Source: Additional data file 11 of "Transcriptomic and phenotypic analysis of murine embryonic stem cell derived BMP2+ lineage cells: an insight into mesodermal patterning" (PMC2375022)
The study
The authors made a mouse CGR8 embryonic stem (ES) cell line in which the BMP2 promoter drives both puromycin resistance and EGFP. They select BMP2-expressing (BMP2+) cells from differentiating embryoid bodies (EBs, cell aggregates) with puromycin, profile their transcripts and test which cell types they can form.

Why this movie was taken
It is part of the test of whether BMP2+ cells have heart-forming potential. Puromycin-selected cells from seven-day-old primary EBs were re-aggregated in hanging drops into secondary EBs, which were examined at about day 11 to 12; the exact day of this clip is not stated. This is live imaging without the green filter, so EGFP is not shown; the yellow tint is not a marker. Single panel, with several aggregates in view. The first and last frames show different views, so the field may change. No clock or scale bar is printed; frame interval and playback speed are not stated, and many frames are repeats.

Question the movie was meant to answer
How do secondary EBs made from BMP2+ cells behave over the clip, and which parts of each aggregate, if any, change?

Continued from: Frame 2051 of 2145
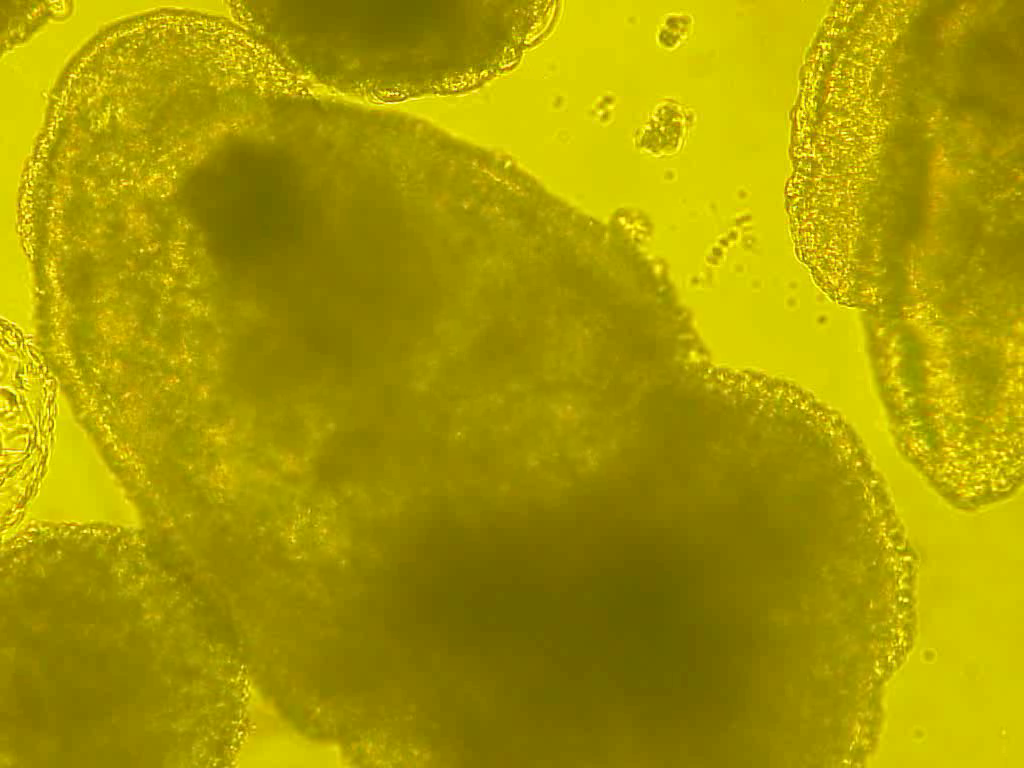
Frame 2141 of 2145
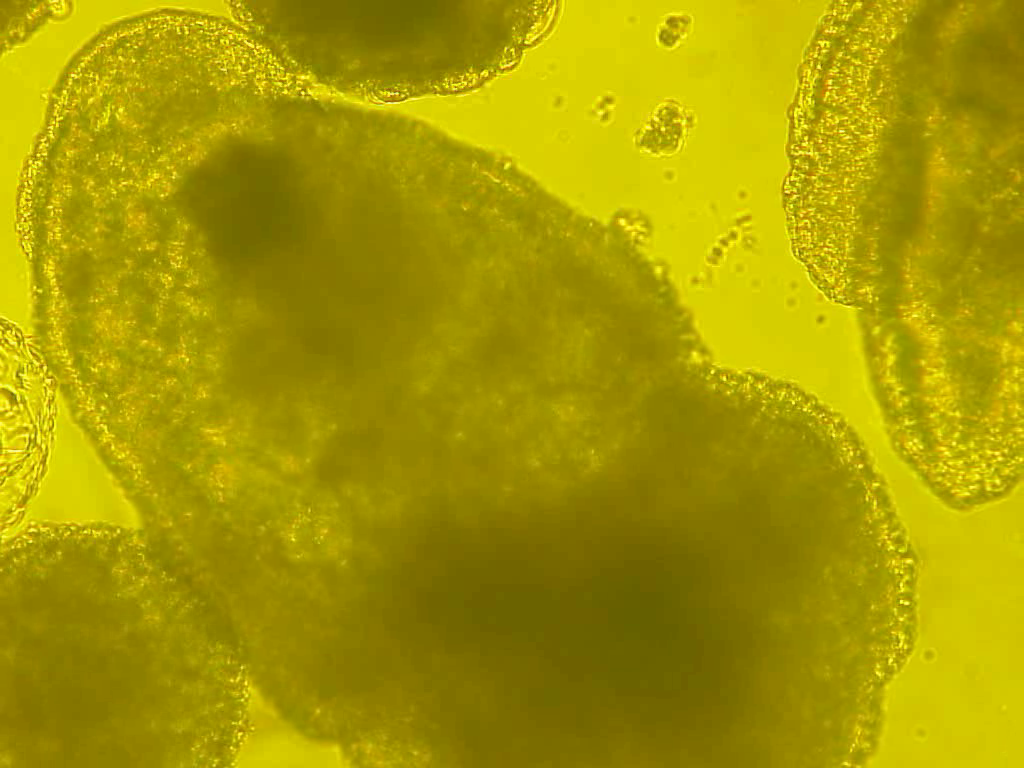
The joined body is still beating as the clip ends, with two more small twitches near frames 2085 and 2117. The notch and joined lobe's rim draw inward each time and recoil, about 32 frames apart.

The separate secondary embryoid body keeps creeping toward the joined body, in the same direction as before. Its scalloped margin and lower tip advance slightly and steadily from frame 2051 to the current frame, while the debris holds its place. Cardiomyocytes should shorten and recoil within a beat, as the joined body does beside it. This continuous movement, with no return stroke and no clear change in the lobe's shape, therefore strengthens the reading of weakly attached tissue drifting or settling. Tissue spreading is less likely, because the inner band and outer edge seem to move together. The medium-filled gap remains open, so no fusion occurs, and without contact the separate body has no path for a beat to reach it.

Each of the three groups has now shown rhythmic, self-driven shortening and recoil: strong in the first, clear in the second and small in the third. BMP2+ derived tissue therefore very probably contains working heart muscle, although no cardiac marker confirms the cell type in this clip.

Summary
Puromycin-selected BMP2+ cells re-aggregated into cohesive secondary embryoid bodies, most with cell-layered rims around dense, light-blocking cores, and at least one body in every group shown beats. No clock is given, so times are frame numbers.

In the first group (1–781), the central body twitched about 40 times, steadily every 19.5 frames. One flank drew in slightly, then about four frames later the flank beside the loose rounded cells snapped inward and the lower rim bulged; everything recoiled between beats. In the second group (783–1571), the large body's sides drew together every 22 frames at first and about every 25 later, towing the small aggregate, while refocusing exposed separate borders. The view was then dark until about 1653. In the third group, all the bodies slid past fixed debris (1656–1669) and settled by about 1678, probably carried by moving medium. The joined body then made small twitches every 28 to 32 frames (1717–2117), while the separate aggregate crept toward it without recoil. No growth or new fusion was visible; brightness changes affected medium and tissue alike.

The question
The movie answers this. The secondary embryoid bodies beat spontaneously and keep their resting shape. In the first group nearly the whole central body deforms, most strongly at the flank beside the loose cells (about 1% of its width at the rim). In the second, the large body contracts and its neighbours are pulled in the same rhythm. In the third, the joined body shortens slightly (about 0.3%) while the separate aggregate shows no twitch. Fixed loose cells or debris exclude stage movement, and the regular rhythm excludes refocusing. This is what pacemaking, calcium-driven shortening and elastic recoil of coupled cardiomyocytes should look like, so heart-forming potential is strongly supported, although no cardiac marker is shown and the real-time rate is unknown. A companion clip of the same first aggregate through the green filter shows the same twitch, with EGFP strongest over the core and not over the twitching flank. A comparison clip of β-actin CGR8 aggregates also shows twitches, of smaller displacement.

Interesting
First, the first group's two flanks contract in a fixed order on every beat, about a fifth of a cycle apart (1–781). Excitation may start near one flank and cross slowly to the other. Confidence is high for the order, low for the cause; calcium imaging with a gap-junction blocker would separate conduction from stretch.

Second, touching second-group bodies move in one rhythm although their borders stay separate (793–1549), while the third group's isolated aggregate does not twitch (1717–2117). Contact may carry force only, or excitation too. Confidence is moderate for shared rhythm, low for electrical coupling; calcium imaging across the contact, then separating the bodies, would test it. In other work, attached cardiomyocyte clusters synchronise (PMC8178324). Both later groups also slow by roughly a tenth or more during filming, perhaps from cooling; repeating at controlled temperature would tell.

Third, beaded cells line several rims, one lobe has a double-contoured margin (clearest near 1871), and one neighbour is thin-walled and bubbled (1736–2141). In other mouse embryoid bodies the outer cells become a polarised primitive endoderm (PMC3994041), so BMP2+ cells may make more than mesoderm. Confidence is moderate for a layer, low for identity; GATA4, laminin and polarity-marker staining, with lineage tracing from EGFP+ cells, would test it.

